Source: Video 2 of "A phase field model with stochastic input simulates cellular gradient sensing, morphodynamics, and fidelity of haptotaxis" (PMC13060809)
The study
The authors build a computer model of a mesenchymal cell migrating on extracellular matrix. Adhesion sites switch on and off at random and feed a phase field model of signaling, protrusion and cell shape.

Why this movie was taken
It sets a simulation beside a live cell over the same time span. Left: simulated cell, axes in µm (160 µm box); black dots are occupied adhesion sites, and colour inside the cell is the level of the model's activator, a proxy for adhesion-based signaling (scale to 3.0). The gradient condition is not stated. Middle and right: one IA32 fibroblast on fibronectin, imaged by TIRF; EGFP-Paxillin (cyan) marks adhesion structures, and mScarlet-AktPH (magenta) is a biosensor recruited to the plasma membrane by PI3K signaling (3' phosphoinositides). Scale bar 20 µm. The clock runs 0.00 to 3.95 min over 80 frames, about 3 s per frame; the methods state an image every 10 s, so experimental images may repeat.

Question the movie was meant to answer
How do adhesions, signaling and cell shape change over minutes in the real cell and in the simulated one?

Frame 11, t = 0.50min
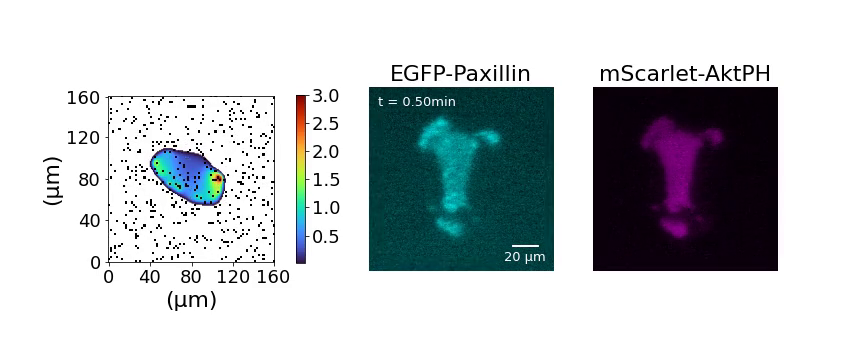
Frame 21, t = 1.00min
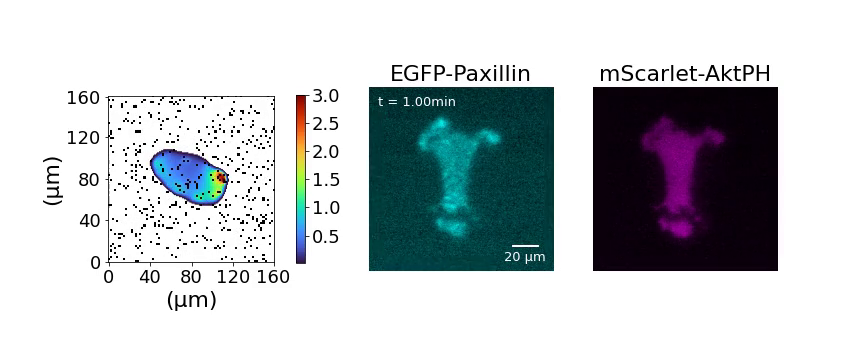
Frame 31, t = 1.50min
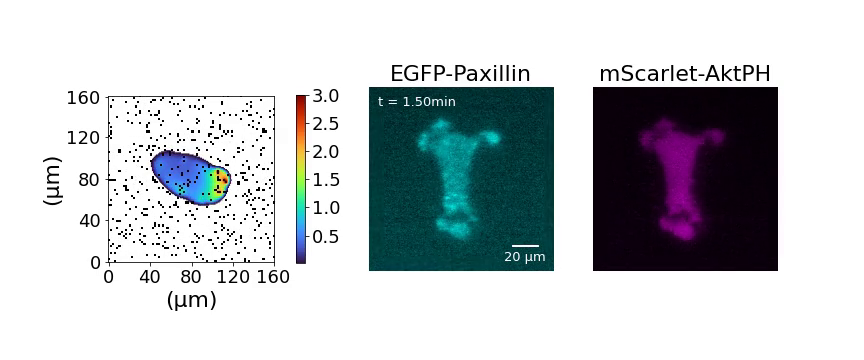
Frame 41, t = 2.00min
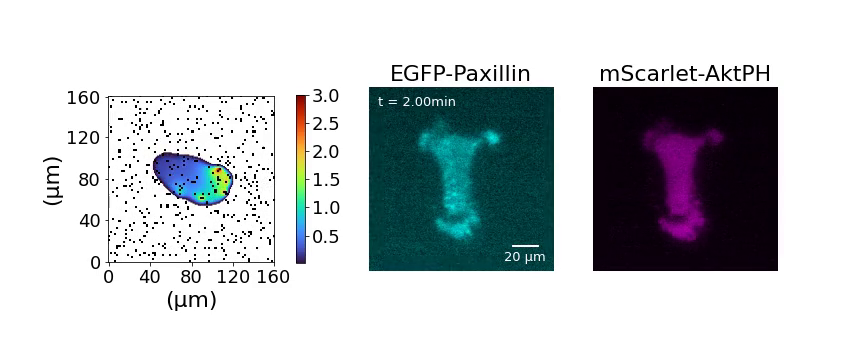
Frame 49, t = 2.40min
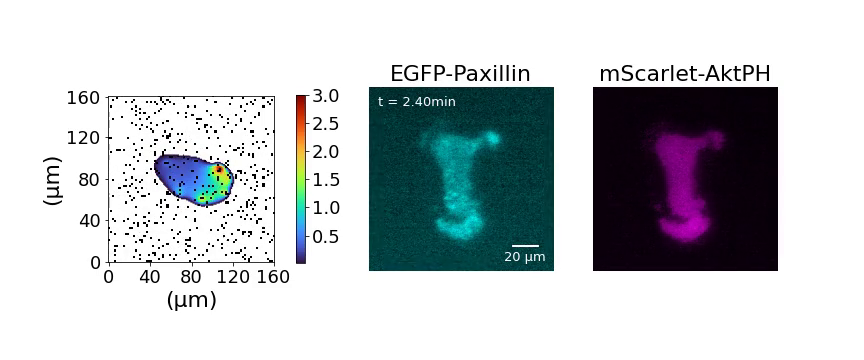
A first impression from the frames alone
The lost lobe fades in place, with its interior thinning before its rim. Seen: the lobe does not first shrink inward from its outer edge. A dim cleft opens between its rim and the trunk by about 1.2-1.5 min, leaving peripheral remnants that fade where they are until about 2.5 min. Known: TIRF reports only membrane close to the glass. Inference: the lobe may peel or arch upward behind a rim still held by adhesions, then lose the rim. The geometry resembles the opposite end, where a peripheral patch is separated from the trunk by a dark gap that partly closes. Gain and loss of contact may thus pass through a similar arched state in opposite order.

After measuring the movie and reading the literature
A fading cell lobe breaks into stationary patches
As one crawling fibroblast loses a lobe, one stretch of the lobe's edge gives way first, a dim cleft deepens behind two surviving adhesion patches, and those patches then fade almost where they stand; whether the membrane lifts off the glass was not measured.

Membrane height and cell volume were not recorded, so the first reader's arch cannot be tested here. What can be tested is the order in which a fibroblast lobe, at the upper left of its broad end, is lost between about 0.75 and 2.6 min. This is one completed event in one cell.

Frames are distinct and the trunk stays within 5% in both probes, so bleaching, focus and display scaling do not explain the loss. The lobe does not act as one piece. A middle stretch of its rim goes first: paxillin halves there by frames 15-25 and the edge recedes up to 3.7 µm. This contradicts the statement that the outer edge does not shrink first. Two rim patches survive. Behind them a cleft, already shallow at frame 1, deepens: paxillin falls to 56% by frames 31-35 while the left rim keeps 80%. In AktPH the cleft is weaker and is never clearly below the rim in box averages.

The two patches then fade almost in place. Their paxillin peaks stay within about 2 pixels while falling several-fold, and other angles through the left patch agree. The same method does see the trunk edge and middle rim move. Against this, AktPH at the top recedes about 3 pixels, and coarse centroids shift about 6 pixels, partly as rim pieces vanish. Paxillin leads AktPH by 1.0 and 1.3 frames. The band of lobe next to the trunk outlasts both patches, so the interior begins to thin early but is not lost first.

My reading is piecemeal retraction as adhesions fail. Whether the patches also left the evanescent field is open. If excitation alone fell, the paxillin/AktPH ratio should hold; it does so only in the left patch and falls in the top patch, middle rim and cleft. A faint AktPH residue in the lobe's outline is slightly above the halo beside the trunk. Thinning and drainage therefore remain nearly as likely as lift.

The right lobe of the same cell offers partial support: its neck dims before its tip, and the tip's paxillin then fades in position, but the film ends mid-event and its AktPH edge recedes. The opposite end resembles the lobe in shape only; its gap fills from about 39% to 85% of trunk AktPH.

Figure 2A shows the cell at 0, 2 and 4 min, so the loss is in print, the sequence is not. Methods give 10 s intervals against the 3 s clock. The other movies are simulations. Retraction of weakly attached protrusions and patchy contact at retracting edges are known: a modest new case of a known kind.

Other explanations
1. Adhesions dissolve and cytoplasm drains from a thin lobe, no lift (0.4 for the remnants' fading). For: paxillin leads AktPH; paxillin/AktPH falls in 3 of 4 lobe regions; middle rim and top AktPH recede; the AktPH cleft is barely below the rim. Against: paxillin peaks and half-edges of two segments stay put; left ratio nearly steady.
2. Plain lateral edge withdrawal of the whole lobe (0.05). True for the middle segment and later the trunk; against it, the fixed left and top paxillin peaks.
3. Focus drift, bleaching, illumination or display scaling (<0.03). Trunk steady within 5%; opposite end brightens; right lobe steady in the same frames.
4. Codec ghosting or scattered light as the source of the residue: ghosting about 0.05 (slow, different decay at two sites); scatter not excluded.
5. Cleft is simply the trough between rim adhesions and trunk: partly true, present at frame 1, but it deepens.
Opposite end: the front gap starts at about 39% of trunk AktPH (44 of 112), holds until about frame 33 and fills to about 85% by frame 80. Similar depth to the rear cleft; the front patch was already separate at frame 1. Resemblance of shape only; a shared arched state in reverse order is untested.

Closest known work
Nearest: PMC2684528 (passages read): in Nudel-depleted cells protrusions are not persistent and retract within minutes, read as lack of stable attachment. Same: lobe loss tied to adhesion and paxillin. Differs: knockdown, and no rim-versus-interior timing in passages read.
PMC12632835 (passages read): label-free interface imaging; retracting edges have heterogeneous adhesion sites. Same: patchy contact in a retracting region. Differs: post-mitotic cells; no order of rim and interior loss in passages read.
PMC4167701 (passages read): lamellipodia without effective surface adherence ruffle; protrusion-retraction cycles. Differs: spreading cells, integrin probe, confocal.
PMC10724141 (passages read): TIRF of protrusion-retraction cycles with a cytosolic volume control. Same: local retraction in TIRF. Differs: Rho GTPase sensors; it has the control missing here.
PMC6635457 (opened, searched): only the edge-analysis methods passage was returned.
PMC10881163 (abstract opening only): fibroblasts make irregular, abrupt trailing-edge retractions.
Left as new: only the order of loss within one lobe of one cell. Peeling and ruffling of unattached lamellipodia is textbook knowledge, recalled and not tested here.

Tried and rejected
Duplicate or held frames: none found. Bleaching, focus and illumination, using trunk and right lobe: rejected. Sliding of left and top paxillin peaks: rejected; sliding of the middle rim: found. Thresholded centroids shifted about 6 px; set aside as affected by rim loss and probably by the trunk, but reported. Paxillin profiles at 120 and 130 degrees hit the time stamp and were not used. Fixed-threshold edges mix fading and movement; half of local peak used. Strict interior-before-rim: rejected by the half-loss map. Constant-ratio test for pure excitation loss: passed in the left remnant only. Residue as proof of lift: only suggestive. Right lobe as a replicate: partial and unfinished.

